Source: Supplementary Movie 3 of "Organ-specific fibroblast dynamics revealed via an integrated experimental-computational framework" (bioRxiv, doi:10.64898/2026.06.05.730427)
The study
The authors compare primary mouse cardiac and lung fibroblasts in culture, without cytokines or with proinflammatory, anti-inflammatory or fibrotic cytokine cocktails, and combine the assays with a computational model of cells and collagen.

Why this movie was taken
It belongs to a set of four movies (1-4) from the live collagen assay. Primary cardiac fibroblasts from adult Col1-GFPtpz mice, which make GFP-tagged collagen I alpha 2, are grown on gelatin-coated slides with ascorbic acid, with or without cytokines, and imaged by confocal microscopy at high magnification. Green is GFP-tagged collagen; it may be inside cells or outside them. Nuclei were dyed in this assay, but no nuclear channel is seen in the first and last frames. Single panel. The movie is captioned only by its number, so which cytokine condition it shows is not known. The printed clock runs from 48 to 70 hours, probably time in culture with ascorbic acid; 12 frames, so about 2 h apart if evenly spaced. No scale bar is seen.

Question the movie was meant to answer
How do the amount, position and arrangement of GFP-collagen change over time around these fibroblasts?

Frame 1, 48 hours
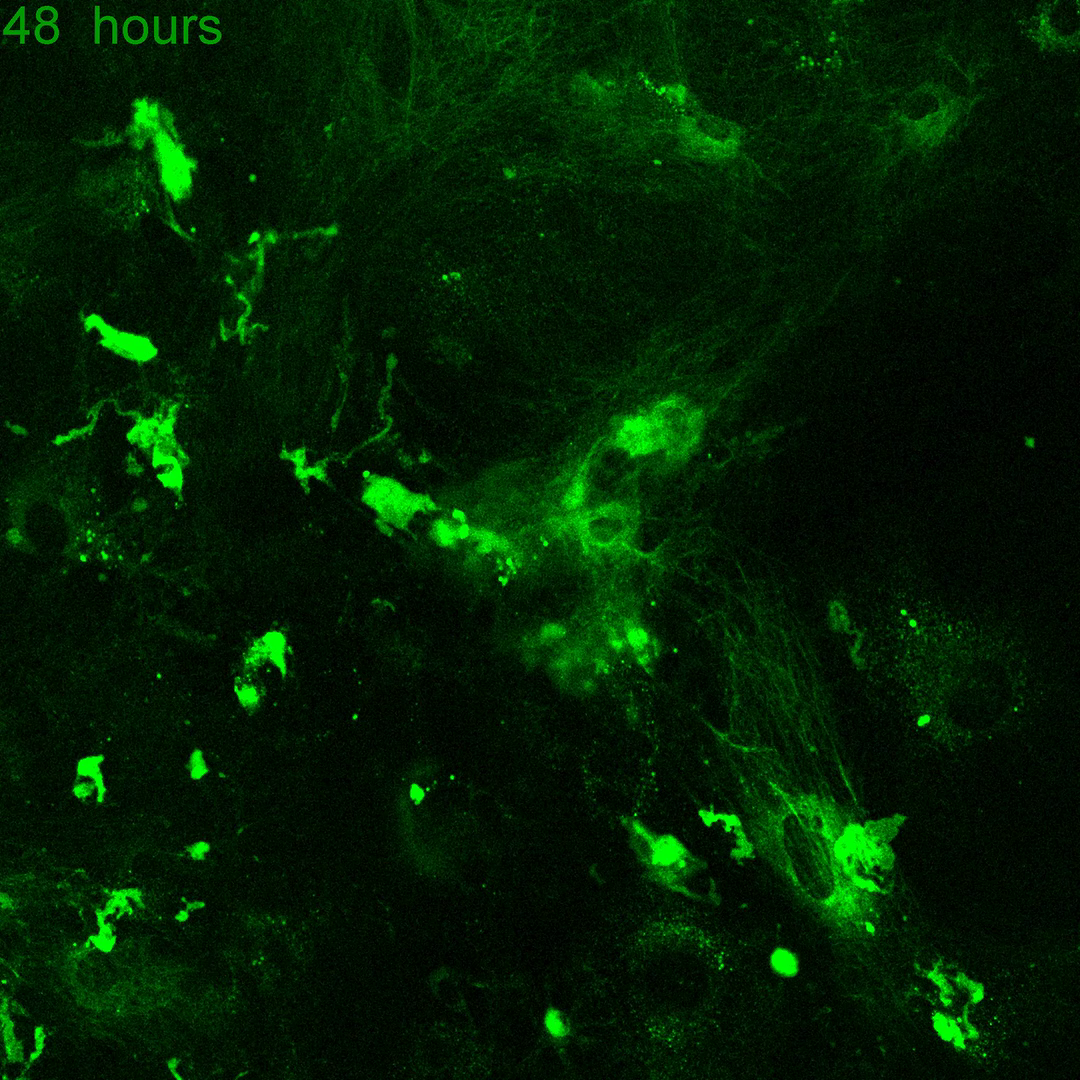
Cardiac fibroblasts build the heart's collagen scaffold, and here GFP-tagged collagen I α2 reports both the chains they are making and the matrix they have laid down. From other work, procollagen folds into triple helices in the ER, helped by ascorbate-dependent prolyl hydroxylation, then passes through the Golgi and is secreted. Its propeptides are trimmed, outside the cell in the usual account but partly inside it in one live-imaging study (PMC8860094), and it assembles into fibrils guided by fibronectin, integrins and cell traction. Fibroblasts also pull on, cut and take up collagen, so the movie tests how these processes change its amount, position and arrangement; the cytokine condition is unknown.

At 48 hours, synthesis and deposition both appear well under way, but unevenly between cells. Several fibroblasts carry strong signal around dark, oval nuclei, as expected for procollagen filling the ER, while others are dim and hold only scattered puncta, perhaps secretory carriers or endosomes and lysosomes with internalised collagen. Fine, roughly parallel strands extend beyond the bright cell bodies and sweep between cells, probably a young fibril network aligned by the cells, though some may lie inside thin processes. The brightest collagen sits in compact clumps and kinked ribbons, probably extracellular aggregates or bundled matrix; rounded or dying collagen-filled cells could explain some. One frame cannot separate secretion from uptake.

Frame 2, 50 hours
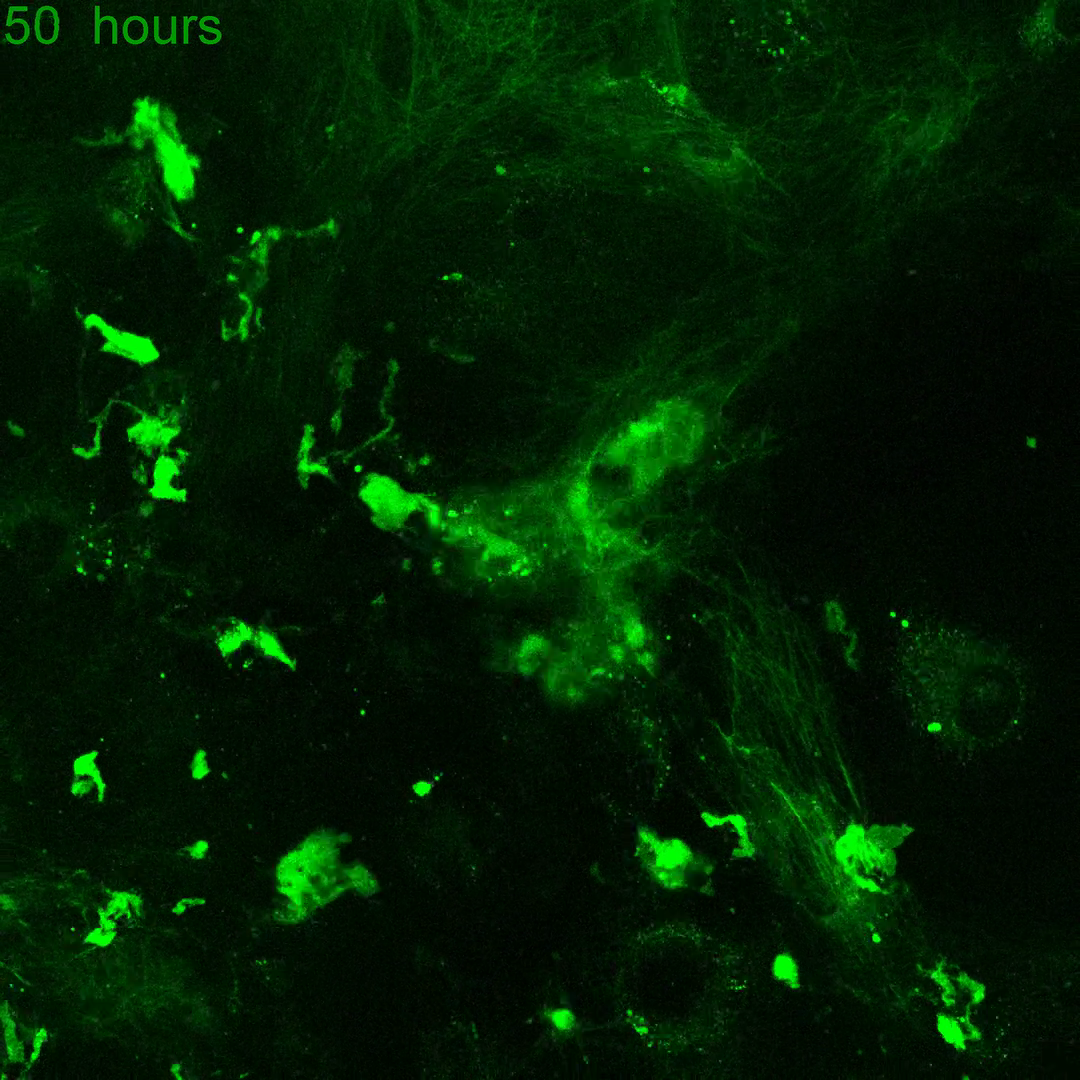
Fibroblasts appear to be remodelling collagen that is already outside them, and two hours brings more rearrangement than obvious net deposition. The fine strands below the central cell cluster keep their course, while the perinuclear signal of the cell at their lower end fades and its nuclear outline is lost. Strands that persist as the cell-body signal changes are more likely extracellular fibrils than processes. The nuclear outlines of the upper-right cell and one central cell also fade, perhaps because the cells moved or emptied their ER, but a small focus shift toward the matrix could do the same.

The dense aggregates behave differently from one another. Many stay put, but one on the left changes from a hook to an arch with pointed ends, and a nearby ribbon draws in its free end, as expected if unseen cells pull on them. A large clump has appeared at lower left with no bright precursor there. That is probably too fast for local fibril assembly, so a loose aggregate or collagen-filled cell probably moved or settled in.

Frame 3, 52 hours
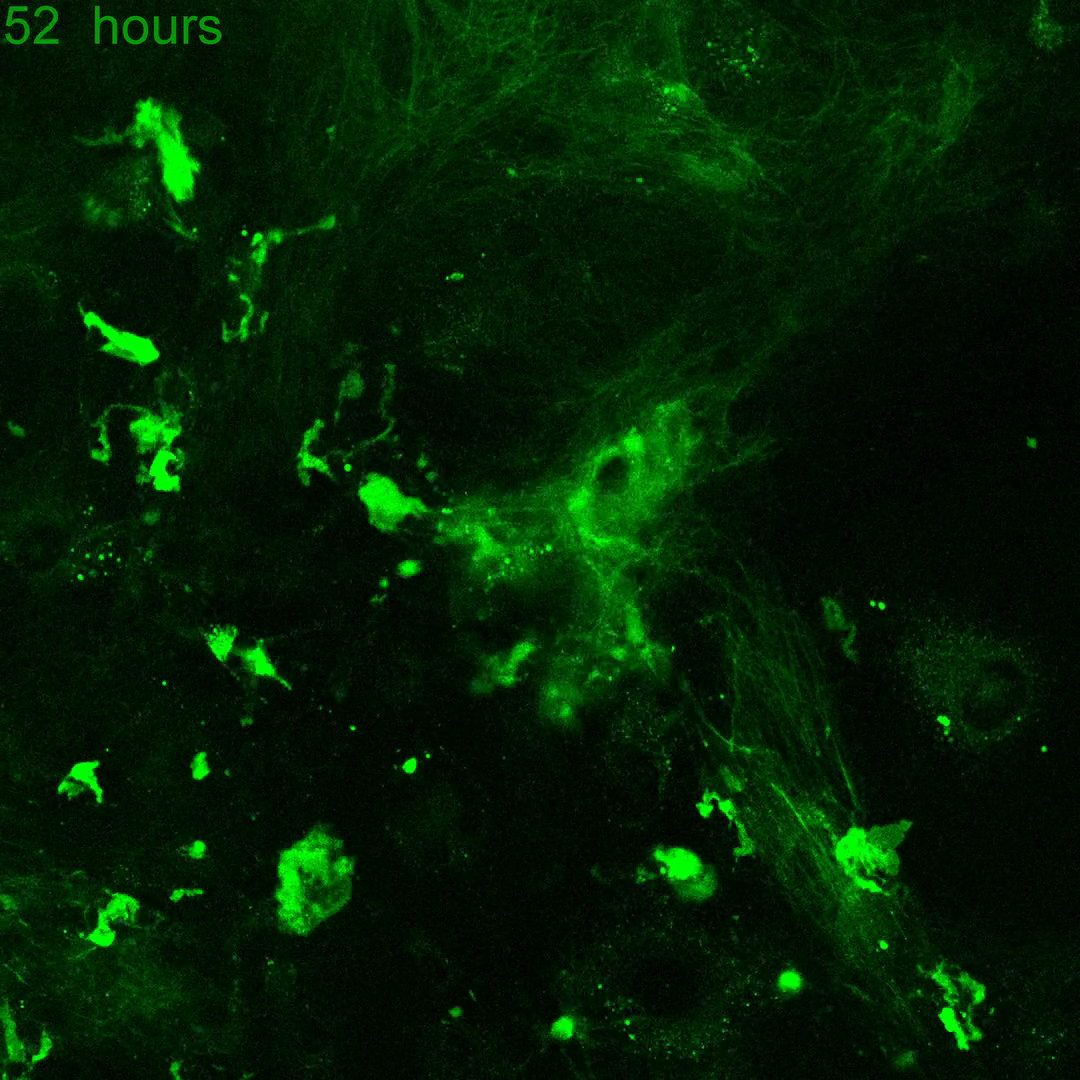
The fibroblasts keep reshaping dense collagen much faster than they change the fibril network. The arch on the left has separated into two pieces with pointed ends, as expected if unseen cells pull it apart, perhaps helped by collagenases; two touching bodies moving apart would look similar. Below the central cells, the rounded collagen-rich lobes become irregular and more separate, so material is being moved or broken up there, or cells are changing shape.

The large lower-left clump has drawn in its side arm and now forms a compact ring around a dimmer centre. This fits a collagen-filled cell retracting, the centre perhaps its nucleus, or an aggregate being compacted.

The upper central cell now shows a sharp nuclear outline within strong perinuclear signal, so it still holds procollagen, and the earlier fading there was more likely movement or focus than an emptied ER. The aligned strands beside the cluster keep their course, supporting an anchored extracellular network, with no clear net deposition over this interval.

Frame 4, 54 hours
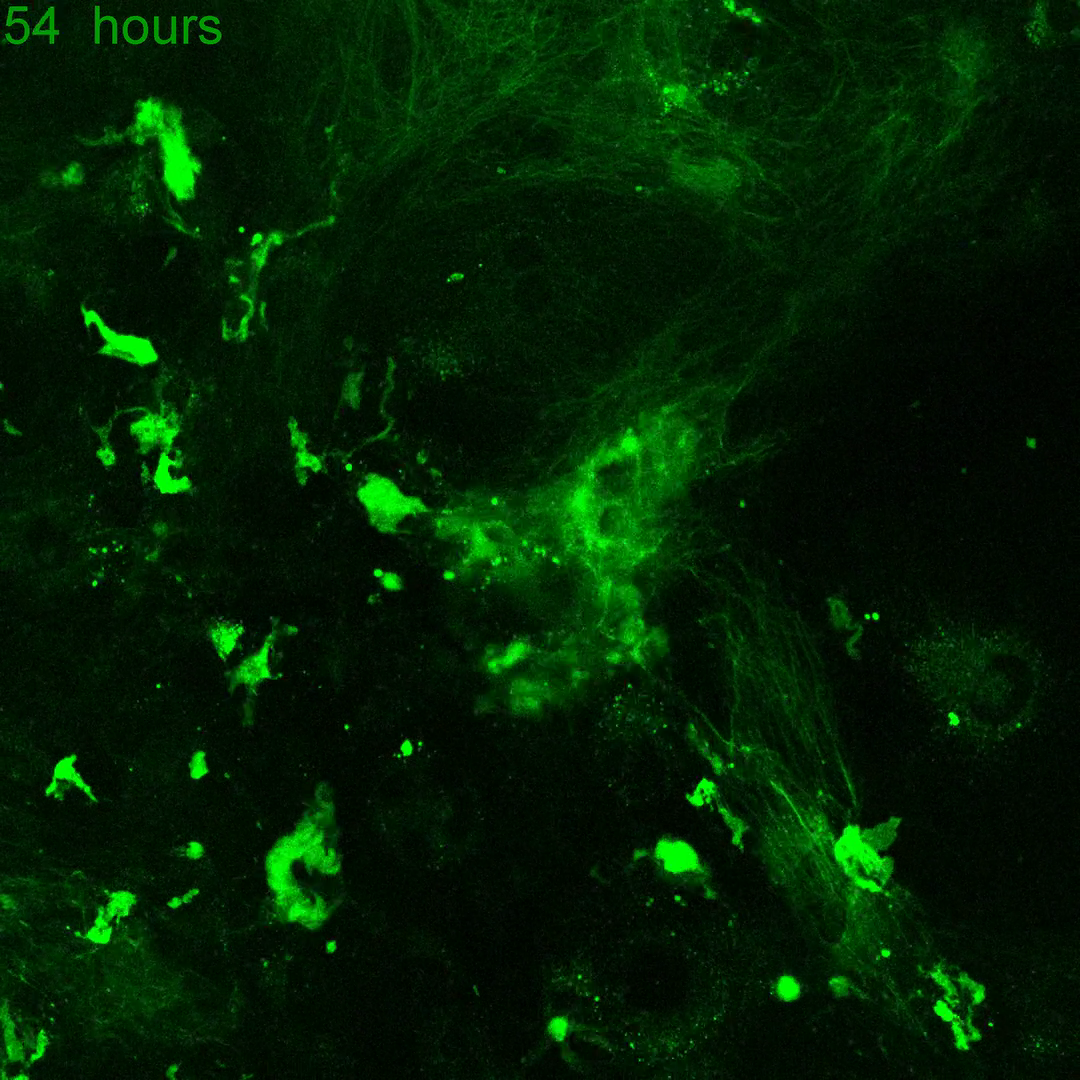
Fibroblasts continue to reshape and move collagen-rich bodies while the fibril network holds. The large lower-left ring has opened on one side into a crescent and put out a blunt arm, reversing its earlier compaction. That weakens the idea that its centre was an enclosed nucleus. A collagen-filled cell changing shape, or a soft aggregate being tugged by unseen neighbours, fits better. Of the two pieces left by the split arch, one now has several new arms, consistent with either multidirectional traction or a cell extending processes.

In the central cluster, two dark ovals now sit within strong perinuclear signal where one was clear before. They are probably two nuclei, from overlapping procollagen-filled cells or one binucleate cell; no division is seen. A faint nuclear outline also returns at the lower end of the aligned strands, but more than half a nuclear length further down them than at 48 hours, so the cell there has probably crawled along the strands. The signal around it is still about a quarter below its 48-hour level, so movement explains the lost outline but procollagen may also have left the cell, or the bright ER may lie out of focus. The strands themselves keep their course, with no clear net deposition.

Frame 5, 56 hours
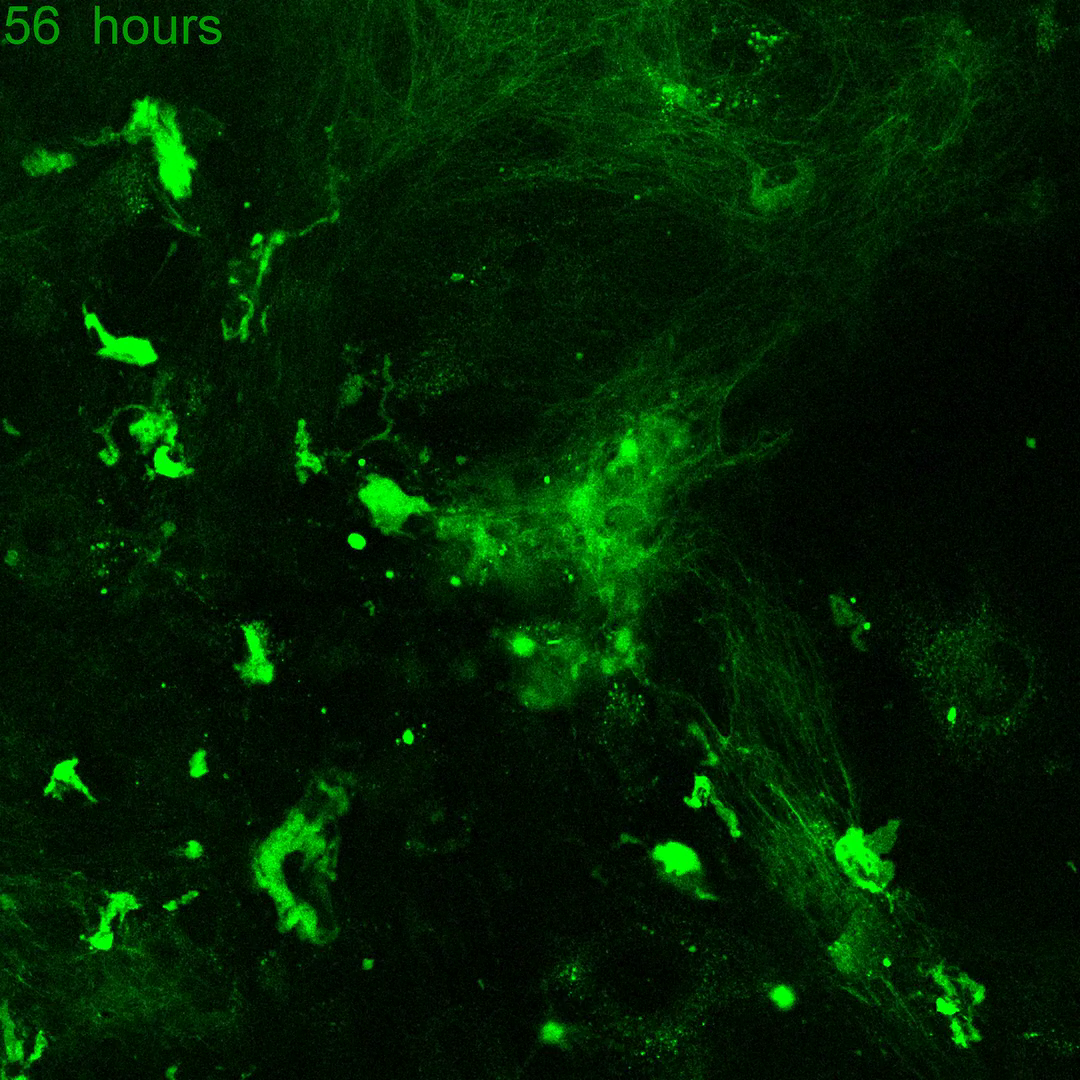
Fibroblasts are moving through a matrix that stays put. Within the upper-right fibril network, the diffuse cell-body signal seen before is gone, and a collagen-filled cell with a clear nuclear outline now sits more than a nuclear length further right. This is most simply one cell migrating, though a second cell coming into view is possible. The surrounding fibrils hold their course. They look slightly crisper, but so do empty areas in this frame, so crispness is not evidence of deposition.

The two pieces left by the split arch are now one compact body without long arms, fringed by puncta. They probably came back together, which weakens enzymatic cutting as the cause of the split and favours motile collagen-laden cells or soft aggregates moved by cells. The puncta could be shed fragments or vesicles.

The lower-left crescent lengthens and frays into dimmer strands, suggesting its collagen is being stretched or spread. Below the central cluster, the lobes give way to a diffuse rounded body with a compact bright spot, showing continued rearrangement without clear net gain.

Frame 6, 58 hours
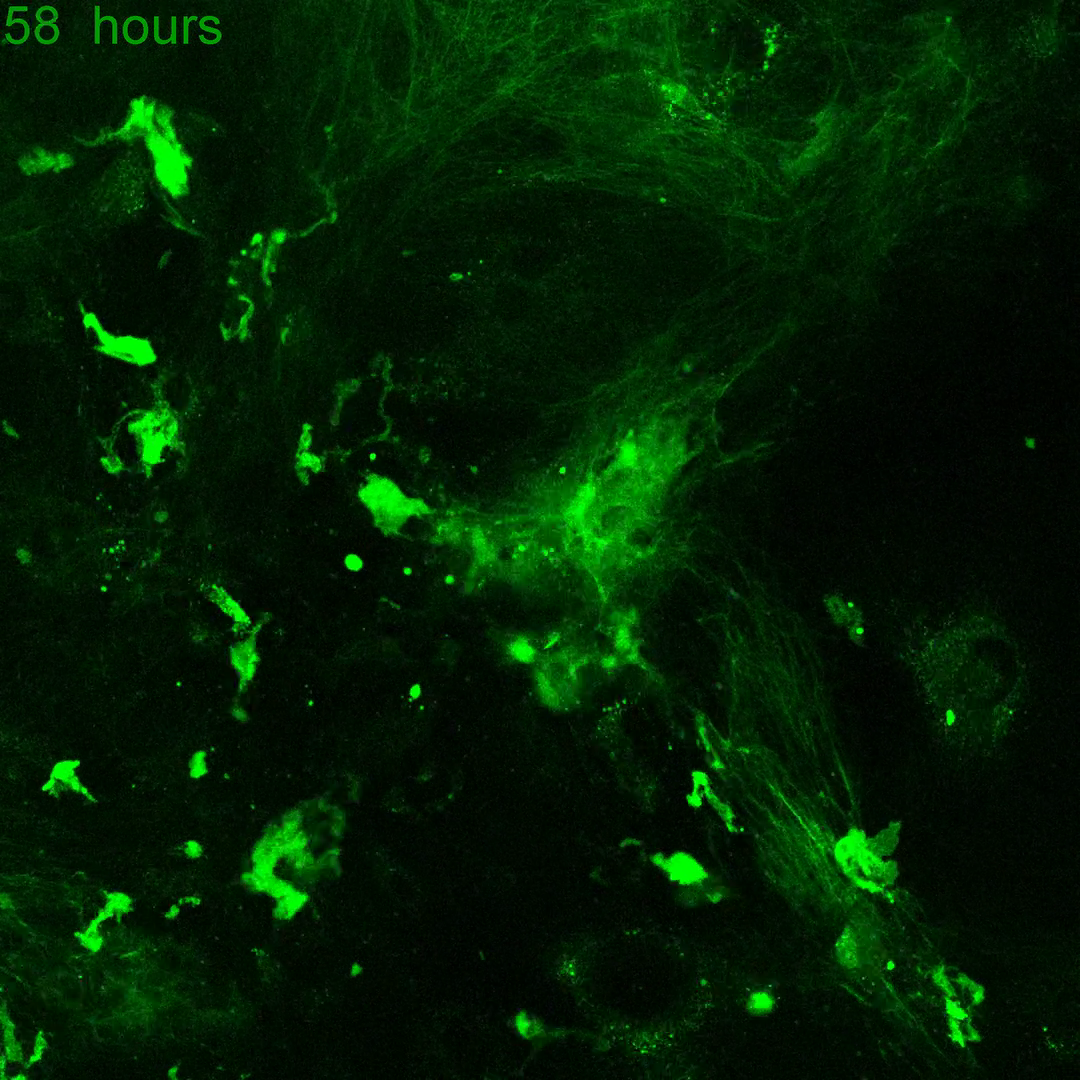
Collagen-laden bodies keep extending and retracting while the fibril network stays anchored. The compact body on the left has lengthened and become two pieces again, the lower one with a trailing tail. Repeated joining and separating favours motile cells, perhaps ones that have taken up collagen, or aggregates tugged by unseen cells, over one-way enzymatic cutting. The lower-left crescent has drawn in its frayed upper end and thickened, so its earlier spreading was not lasting dispersal.

The collagen-filled cell in the upper-right network has probably moved again: its signal now lies further up and right, elongated and without a clear nuclear outline. The surrounding fibrils keep their course, as expected if it crawls through matrix without dragging it along. In the patch it has just crossed, fibrils now stand out somewhat more than at 50 hours, a first hint of local deposition.

In the central cluster, two dark ovals, probably nuclei, are now sharp, but the diffuse signal around them is no stronger than two hours ago. The cells have therefore shifted or come into focus, without clear build-up of procollagen. The lower aligned strands show no net gain.

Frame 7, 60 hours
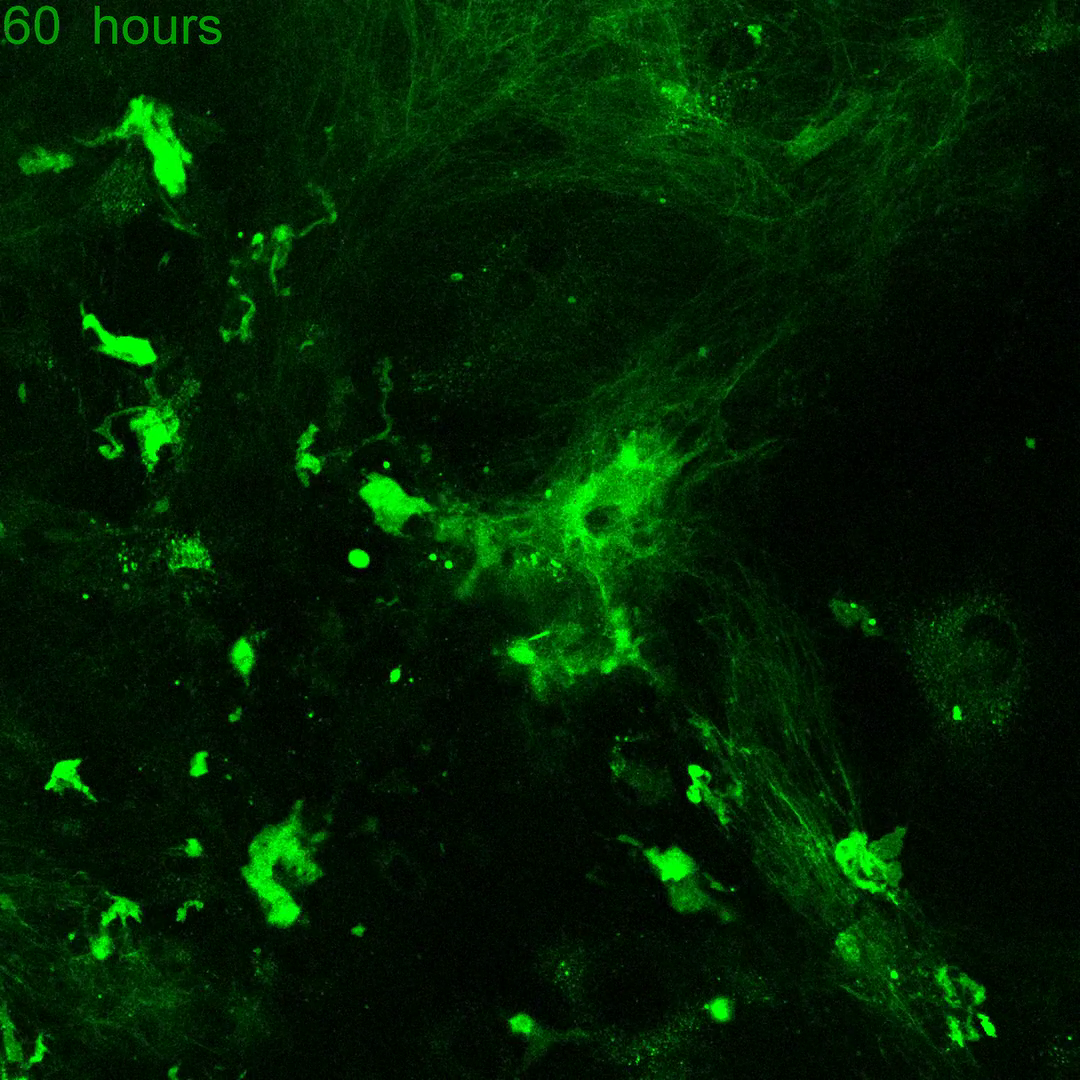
Collagen-laden bodies keep breaking up and moving while the anchored network holds. On the left, the lower of the two pieces draws in its tail to a compact spindle, leaving a small fragment below. The upper piece is gone from its place, and a granular body with scattered puncta now lies further up and left. If these are the same object, the pair has separated more widely and one half has loosened into grains, as in a motile cell carrying vesicles of internalised collagen, or an aggregate being fragmented. Their identity is uncertain across a two-hour gap.

The lower-left crescent loses its dim outer flank and becomes more compact, probably by retraction.

In the central cluster, one larger nuclear outline now sits in a ring of strong perinuclear signal where two ovals were clear, suggesting the overlapping cells shifted, though focus could contribute. The rounded lobe below has become irregular. The upper-right cell is narrower and more strap-like, with little displacement, aligned with nearby fibrils, consistent with contact guidance. Fibrils in the patch this cell crossed earlier hold the brightness they had gained by 58 hours, so that gain was not a one-frame flicker; the lower aligned strands show none.

